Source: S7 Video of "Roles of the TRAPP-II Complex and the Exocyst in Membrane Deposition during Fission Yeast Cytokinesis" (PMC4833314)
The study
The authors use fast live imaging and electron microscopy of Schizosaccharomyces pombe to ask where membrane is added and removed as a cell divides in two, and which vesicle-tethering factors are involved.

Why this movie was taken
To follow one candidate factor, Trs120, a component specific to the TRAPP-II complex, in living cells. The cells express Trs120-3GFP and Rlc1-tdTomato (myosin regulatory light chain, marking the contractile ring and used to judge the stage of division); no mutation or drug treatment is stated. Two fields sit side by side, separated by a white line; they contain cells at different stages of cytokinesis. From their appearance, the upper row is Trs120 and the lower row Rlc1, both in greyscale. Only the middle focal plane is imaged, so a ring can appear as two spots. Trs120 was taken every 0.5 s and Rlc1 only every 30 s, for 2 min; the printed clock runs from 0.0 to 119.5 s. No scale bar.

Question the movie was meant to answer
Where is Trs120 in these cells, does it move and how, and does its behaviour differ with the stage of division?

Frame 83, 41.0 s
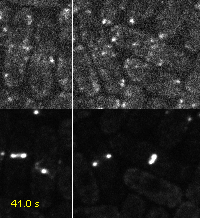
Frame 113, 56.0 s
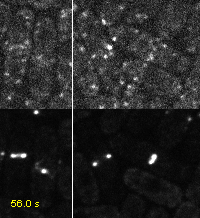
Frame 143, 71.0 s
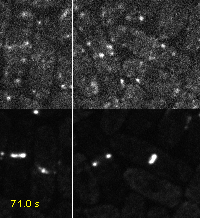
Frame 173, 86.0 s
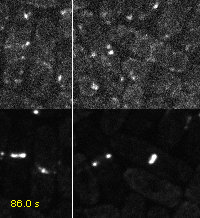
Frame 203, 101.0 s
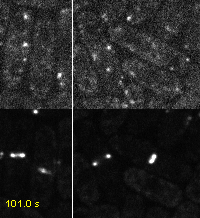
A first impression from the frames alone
Trs120 briefly forms a near-continuous line across a whole furrow, reaching beyond the myosin bar. At 71-78.5 s signal in the partly constricted cell joins into a thin, slightly tilted line that ends in a bright spot outside one myosin edge. Earlier signal there was a cloud or separate spots. At about 78.5 s a row of small puncta also spans the plane of the nearly closed cell, where myosin is only a short bar. Other work places TRAPP-II tethering along the whole furrow (PMC12574955). A line could mean many vesicles held along furrow membrane already laid down, a membrane tubule, or vesicles strung on actin. The tilt relative to the ring favours something other than Trs120 on the ring itself. Noise could also join neighbouring dim spots.

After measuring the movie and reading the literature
Vesicle-tether dots line up along one furrow
In one of four dividing yeast cells measured in this movie, dots of the vesicle-tethering protein Trs120 lined up across the division plane for about 40 seconds, as expected from the source paper's finding that they dock along the whole furrow; whether the row was separate dots or briefly a continuous structure cannot be told.

Tests that could not be run come first. There is no membrane, actin or Ypt3 marker, no stack, and S4 Fig, the paper's analysis of this experiment, was not supplied. What the dots are attached to is therefore untested.

As a fission yeast cell divides, vesicles add membrane to the furrow behind the contractile ring. The first reader saw the tether Trs120 form a brief, tilted line across a furrow.

In that one partly constricted cell the row is real: its weakest quarter is 1.54-1.64 times the flanks in frames 113-160, and off-plane controls in the same cell are 0.88-1.17. But it is 1 of 4 dividing cells measured in this movie; the other three peak at 1.33-1.42. It builds by about frame 113 and fades after about 192, so it is not confined to 143-158. Chance alignments of dots elsewhere in the field match its score at 1-2 places per window. The nearly closed neighbour has only a weak row, present earlier too.

Whether it is a line or dots is not settled. The mid-furrow gap is filled in 131-150 and nearly empty in 151-158. A line with two end spots fits 143-150 and 143-158 better than five placed spots, and worse in the other four windows; freely placed spots fit better again. The tilt is a misreading: the row is flat at the myosin level and bends up only at the right end, toward a spot 4 pixels off plane. Lateral overshoot beyond myosin is about 2 pixels, near the registration error.

The simplest reading is several tethered Trs120 compartments at once. Two of two Trs120 cells in S6 show such rows at some time points, though control values occasionally do too, and two of two Ypt3 furrows in S8 show strong rows; Syb1 and Myo52 rows were seen by eye.

The source paper already says Trs120 puncta dock along the whole furrow, and Fig 5H plots sites outside the ring bars. EM there shows vesicles and tubulovesicular structures along the furrow, and a later paper repeats the view.

One detail is left. The right-end spot persists 56 s, frames 129-240, against about 8 s reported for Trs120; none of 400 off-plane trackers stayed as bright throughout. It resembles Ypt3's long rim dwell, about 27 s with values to about 55 s. It is one spot in one cell, and a tip dot also lasts, so a trans-Golgi element is as good a reading. Overall: real, ordinary, already in the source paper.

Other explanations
Short-lived tubulovesicular element or continuous sheet-edge: about 15%. For: BIC in 143-150 and 143-158, tail at the right end, tubulovesicular profiles along the furrow by EM. Against: gap in 151-158, spots preferred in the windows before and after, and freely placed spots preferred throughout where compared.
Vesicles on actin or Myo52: Myo52 makes an in-plane row and division-site Trs120 depends on For3. Compatible with the best explanation; untested here.
Trs120 on the myosin ring: the flat part is at the Rlc1 row, so tilt is no argument against it; the off-plane right spot is. Middle-plane bars of a small ring include out-of-focus light. About 5%.
Noise joining dim spots: contradicted for the averaged row in this cell, but chance alignments elsewhere reach the same score at 1-2 places per window, so row shape alone is weak evidence.
Drift, bleaching, channel offset: ratios are local, Rlc1 stays at y about 46, offset at most 1-2 px; dimmer cytoplasm may make the row look sharper (inference).

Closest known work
PMC4833314 (source, opened): same protein and movie; docking along the whole furrow. Left over: a momentary row in one cell, and one 56-s Trs120 spot versus about 8 s reported; long rim dwell is reported there for Ypt3.
PMC12574955 (opened, passages; figures not viewed): says TRAPP-II tethers along the whole furrow; Trs120-3GFP docking in wild type biased to the leading edge; longer lingering in ync13 deletion. No row or long rim dwell in passages read.
PMC12132233 (its preprint): abstract opening only, not opened.

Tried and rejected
Went against the reading: strong row in only 1 of 4 cells; line + 2 spots preferred to 5 spots in two windows; equal scores elsewhere in the field; 2 of 64 S6 control values above 1.5 and many S6 plane values near 1.
Failed or discarded: a check gave no output; a check line filter dominated by cell borders; a check loose tracker jumped between spots, its 101-119-s figures for furrow spots dropped; a check syntax error, redone; a check null crashed, redone; Ypt3 post-ring position in a check misplaced and ignored; free-spot counts in a check not used because BIC was near the limit tried.

